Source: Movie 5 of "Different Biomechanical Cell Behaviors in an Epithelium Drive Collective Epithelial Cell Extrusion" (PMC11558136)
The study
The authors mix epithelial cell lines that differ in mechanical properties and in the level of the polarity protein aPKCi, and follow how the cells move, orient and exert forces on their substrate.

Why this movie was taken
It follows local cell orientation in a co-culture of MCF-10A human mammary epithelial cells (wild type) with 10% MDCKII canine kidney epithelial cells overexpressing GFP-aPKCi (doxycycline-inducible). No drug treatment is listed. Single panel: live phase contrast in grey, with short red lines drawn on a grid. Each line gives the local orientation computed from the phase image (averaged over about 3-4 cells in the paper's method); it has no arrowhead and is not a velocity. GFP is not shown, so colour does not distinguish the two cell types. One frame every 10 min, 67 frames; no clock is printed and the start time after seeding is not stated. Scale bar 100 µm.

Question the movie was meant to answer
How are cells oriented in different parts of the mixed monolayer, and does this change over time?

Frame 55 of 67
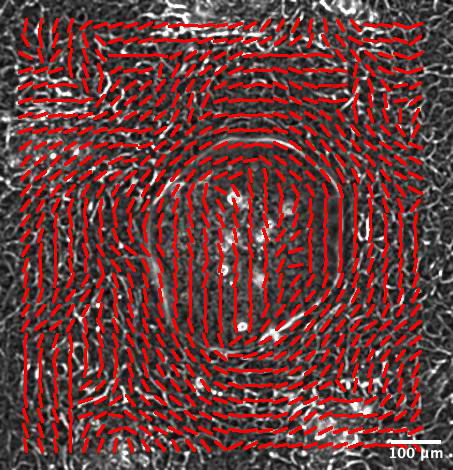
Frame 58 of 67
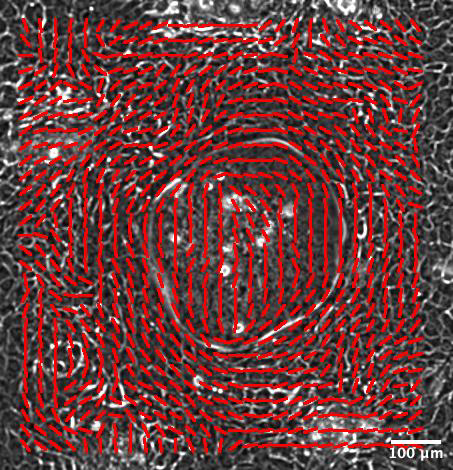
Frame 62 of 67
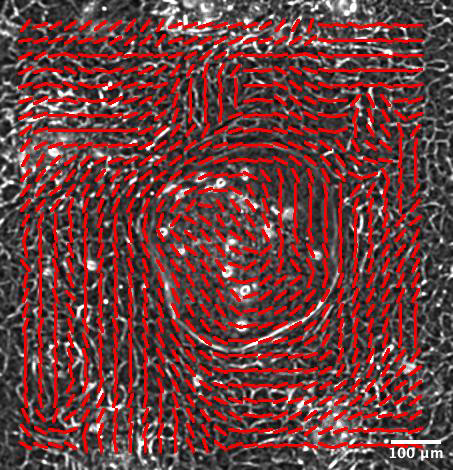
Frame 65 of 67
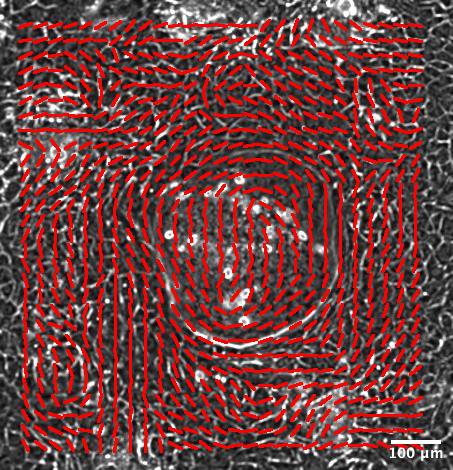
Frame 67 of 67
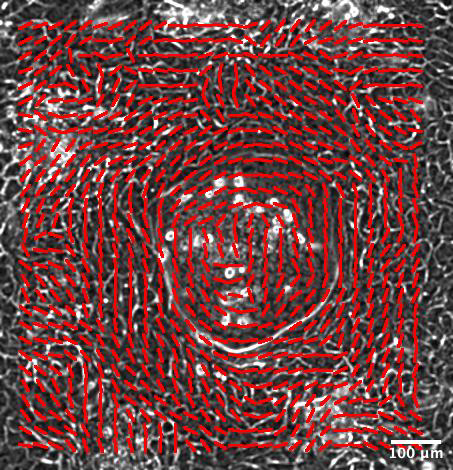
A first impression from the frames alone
Late rounded bodies line up in an arc inside the margin and avoid the right-hand band. Seen: the rounded bodies are not scattered evenly. From about frame 57 many form a curved row inside the top and upper-right edge, roughly following the outline, with others in a column toward the base. The band beside the right flank, where axes stay parallel to the edge, holds few. Inference: the arc could mark where the aligned margin meets the disordered core, a height step such as a fold, second layer or fluid-filled dome (MDCK sheets are known to form domes), or a line of stress favouring extrusion. Loose bodies could also simply collect in a groove.

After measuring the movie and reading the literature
Rounded bodies leave a smooth crescent nearly empty
In one island of kidney cells boxed in by breast cells, none of 21 rounded bodies marked in the last frame lies in the smooth crescent at the upper-right edge, but chance alone would leave that crescent empty about one time in nine, and the cause is untested.

The tests that would settle this are missing. There is no height map, death marker or nuclear count for this field, and a direct comparison of body position with local texture failed to run. What follows concerns one island and 21 hand-marked bodies.

The island is a patch of canine kidney cells overexpressing aPKCi, hemmed in by human mammary cells. Late in the movie bright rounded bodies build up on it, and most stay near the same place from frame to frame. Fig. 2E shows the same field at +13 h and +60 h, matching about frames 14 and 61, so a frame is probably one hour, not ten minutes.

Are the bodies arranged? Weakly. By eye about ten make a bent row under the upper margin and about six a column. None of 21 lies in the upper-right crescent, but that place was chosen after looking and would be empty by chance about 11% of the time. The longest empty stretch of margin is 191 degrees (p = 0.028), and 3 of 21 lie within 20 px of the rim where 7 are expected (p = 0.04); neither is corrected for about eleven statistics. Against an arc, there is no enriched ring (12 of 21, expected 9.3), no closer spacing, and the right-hand band is not significantly empty (2 of 21, expected 3.7, p = 0.25). The overlay is not the cause, as it covers both regions equally.

The crescent is the smoothest margin: texture 14.7, against 18.1 for the other margin and 22.1 for the core. The difference grows from about frame 13, long before the bodies accumulate. Yet several bodies in the upper-left row and lower column lie on low or middling texture. An ordered margin beside a disordered core fits poorly by eye, because the core is largely aligned in frames 46-59.

My reading, inferred at about 40%, is that a crowded or thicker core sheds cells that stay attached. Chance (35%) and settling against a step (20%) remain serious rivals. Of five other movies, none shows a matching arc. Movie 8 turns grainy and gains bodies late, with a partly clean flank, but many of its bodies sit at the rim.

The paper shows the bodies in Fig. 2E without comment. Crowding-driven loss of surrounded MDCK clones is known (PMC4848481). What is left as new is an uneven placement in one island, worth counting in the existing recordings but of low interest as it stands.

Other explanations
1) Chance, plus the eye joining dots (about 35%). For: P about 0.11 for the crescent, p = 0.25 for the right band, no ring enrichment, no closer spacing, no arc in 5 other movies. Against: p = 0.028 for the empty margin and p = 0.04 near the rim, both uncorrected.
2) Loose bodies settled against a ridge, groove or height step, including a dome (about 20%). For: some bodies move or smear (smears in Movie 4). Against: most keep their place between frames. Not testable without height data or moving the medium.
3) A line of stress where an aligned margin meets a disordered core (about 5%). Against, by eye: in frames 46-59 much of the core is itself aligned vertically (a check and supplied frames). No order value or stress was measured; lines average about 90 um and bright bodies may bias them.
4) Bodies hidden by the overlay: rejected.

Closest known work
Nearest opened: PMC4848481 (passages). Same: MDCK clones fully surrounded by other cells become compacted and lose cells by death and extrusion. Differs: scribble knockdown among wild-type MDCK; no map of lost cells against texture in the passages read. PMC11558136 (source, opened): same island, bodies visible in Fig. 2E, not analysed. PMC10112887 (opened in passages): model tying extrusion to defects and stress and citing experiments on +1/2 defects; no defect test was run here. Abstracts only: PMC12571905 and PMC11378474 (crowding and live extrusion), PMC6398478 (confined MDCK layers detach). Left as new: only the uneven placement within one island relative to a smooth crescent, weakly supported.

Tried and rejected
Overlay hiding bodies: rejected. Ring enrichment at 20-50 px, closer spacing and avoidance of the right-hand band: tested, not significant. Free floating: unlikely for most bodies. Texture percentile at body positions: script returned nothing, that part not rerun. Not run: test against local order or defects; counts in Movie 8; height, death and nuclear measures (no data). Outline and bodies were marked by hand once, in one frame, by one observer. Six searches covered titles and abstracts only.

